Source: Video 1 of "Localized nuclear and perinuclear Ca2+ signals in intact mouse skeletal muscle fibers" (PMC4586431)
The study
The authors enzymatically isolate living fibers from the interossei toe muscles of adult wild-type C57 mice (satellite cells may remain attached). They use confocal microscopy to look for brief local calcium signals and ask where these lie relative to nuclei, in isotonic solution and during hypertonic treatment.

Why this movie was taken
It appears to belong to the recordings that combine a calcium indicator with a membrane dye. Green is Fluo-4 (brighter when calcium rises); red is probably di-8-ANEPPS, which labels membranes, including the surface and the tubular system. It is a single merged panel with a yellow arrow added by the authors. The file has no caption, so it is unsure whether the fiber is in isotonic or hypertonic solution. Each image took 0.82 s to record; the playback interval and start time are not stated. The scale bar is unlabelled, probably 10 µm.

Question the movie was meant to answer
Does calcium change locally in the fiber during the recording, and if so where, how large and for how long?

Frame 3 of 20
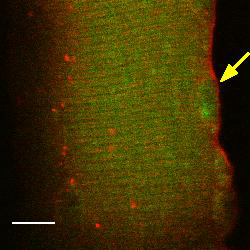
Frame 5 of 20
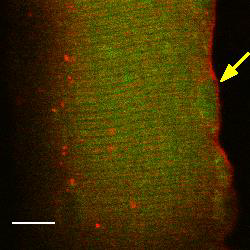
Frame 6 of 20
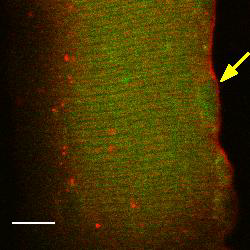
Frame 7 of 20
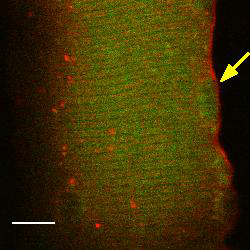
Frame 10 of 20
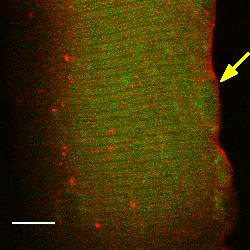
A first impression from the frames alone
Low, sustained calcium plateau that switches off within one image. Frames: a weak rise in about frames 3-6 fades in frame 7, then the same spot stays raised from frame 8 through 14 and is lost in frame 15. Inference: a plateau of fairly constant brightness that ends abruptly suggests one or a few channels held open, or rapid repeated openings, rather than single sparks. If scans were consecutive, the second plateau lasted over 5 s, very long for ryanodine receptor release. It differs from the brighter, shorter releases at the pocket, so the fiber may use two release modes. A Fluo-4-rich organelle moving out of focus remains possible.

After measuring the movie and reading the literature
Calcium spot stays on for seconds, then stops
At one spot inside one living mouse muscle fiber in hypertonic solution, a calcium dye stayed about 30% brighter in seven images in a row (about 5 to 6 seconds) and was back to baseline in the next image, which looks like an unusually long local calcium release, though no test of the cause was made and an organelle is not ruled out.

What cannot be tested comes first: this site has no blocker, z-stack over time, organelle dye or line scan, so its calcium source and channel are unknown.

The observation itself is real. Muscle fibers under osmotic stress release stored calcium in brief local puffs. At one site among the myofibrils, 20 µm from the arrowed pocket, the calcium dye rises in frames 3-6, dips in frame 7, stays 25-33% above its later baseline in 7 of 7 images (8-14), and is off in 6 of 6 afterwards. The contrast is 29.7 display units; nowhere else in the fiber interior exceeds 7.2. Within the plateau, brightness varies no more than noise. The supplement gives hypertonic solution and 0.82 s between images, so the run spans about 5 s.

Some measurements limit the story. The early phase is dimmer on average than the plateau, and three levels fit better than two, so this is not a clean on-off switch. Striation contrast, the only usable focus measure, declines slightly over the movie and drops locally by 1.6 step-SD just as the spot goes off; one half of the fiber is borderline, the other goes the opposite way. Spot brightness does not follow contrast, no clear dot remains when it is off, and the two phases share a position within about 0.3 µm. A focus change or moving organelle is therefore less likely, not excluded (about 20%).

The best explanation is a fixed release site that is open, or reopening often (about 60%, inference). The scanner sees the spot for only about 10 ms per image. If images were independent looks, 7 of 7 implies it is on at least 65% of the time, which argues against sparse sparks but not against rapid bursts. The end is known only to be faster than about 0.82 s.

The authors plot only the pocket of this fiber; I found no duration for cytosolic signals, and they warn that such images cannot time events precisely. Their own line scan near a nucleus shows recurring flat plateaus of about 0.7 s, the nearest known case I opened. Plateau-shaped embers are an established class, with far shorter examples in honey bee muscle. The key mammalian papers could not be opened. What is left as new is the location and the length, in one fiber. None of the 2 other movies shows a matching site.

Verdict: a confirmed single observation, unreported here, best read as a long example of a known kind. It does not establish a second release mode.

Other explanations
1. Dye-loaded organelle moving in z, or a small local focus change, about 20%. FOR: compact; axial resolution about 2 µm; local striation contrast drops 1.6 step-SD at frame 15; position repeat is only bounded to 0.31 µm. AGAINST: brightness does not track contrast; shared structure in on and off frames is unchanged (cross power 12.6 against 12.8 and 12.4 within); no clear punctum when off.
2. Transient inside a mitochondrion or other compartment, about 13%. FOR: AM dyes can enter organelles (established knowledge); seconds-long duration fits. AGAINST: nothing here tests it either way.
3. Release just outside the focal plane, about 5%: explains low amplitude, not duration.
4. Noise, bleaching, drift or codec, under 2%.
5. Spillover from the pocket, under 1%: 20 µm away, r=0.18.
'One or a few channels held open' is not decidable at this rate. 'Two release modes' rests on one site against 3 pocket events.

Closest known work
Nearest opened: PMC4586431 (the source), Fig 5D,E: same preparation, perinuclear plateaus of about 0.7 s recurring within 4 s. Left as new: a site away from the marked nucleus-like pocket and a raised run of 7 images (about 5 s).
PMC8373864 (opened in passages): honey bee muscle; sparks, plateau embers (mean 57 ms) and bursts at fixed sites; says similar long events occur in skinned adult mammalian fibers and embers in intact mouse fibers under depolarization. Differs in species and in far shorter duration.
PMC2575405 (opened in passages): intact mouse fibers under osmotic stress, images at 0.9 Hz and line scans. Same stimulus class; no seconds-long plateau in the passages read; not read in full.
PMC7769825 (opened): the matches were references only.
Not available: PMC2278952, PMC2234470, PMC18250, PMC1464547, the key mammalian spark, ember and long-event papers, known here by title only. Longer events may be in them.

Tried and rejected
Noise over all positions and windows: rejected. Drift and repeated frames: none found. Focus: tested in six regions; no significant on/off difference, one borderline (p=0.051) and a 1.6-SD local step at frame 15, so weakened, not excluded. Bleaching: too slow. Red as control: unusable. Resting punctum: none clear. Pocket coupling: none. Clean two-state switching: not supported over three levels. My first report put the position repeat at 0.04 µm; the bootstrap supports only under 0.31 µm. Similar sites in videos 2 and 3: none; drawn arrow and outline in video 2 masked. A script failed, rerun as a check.

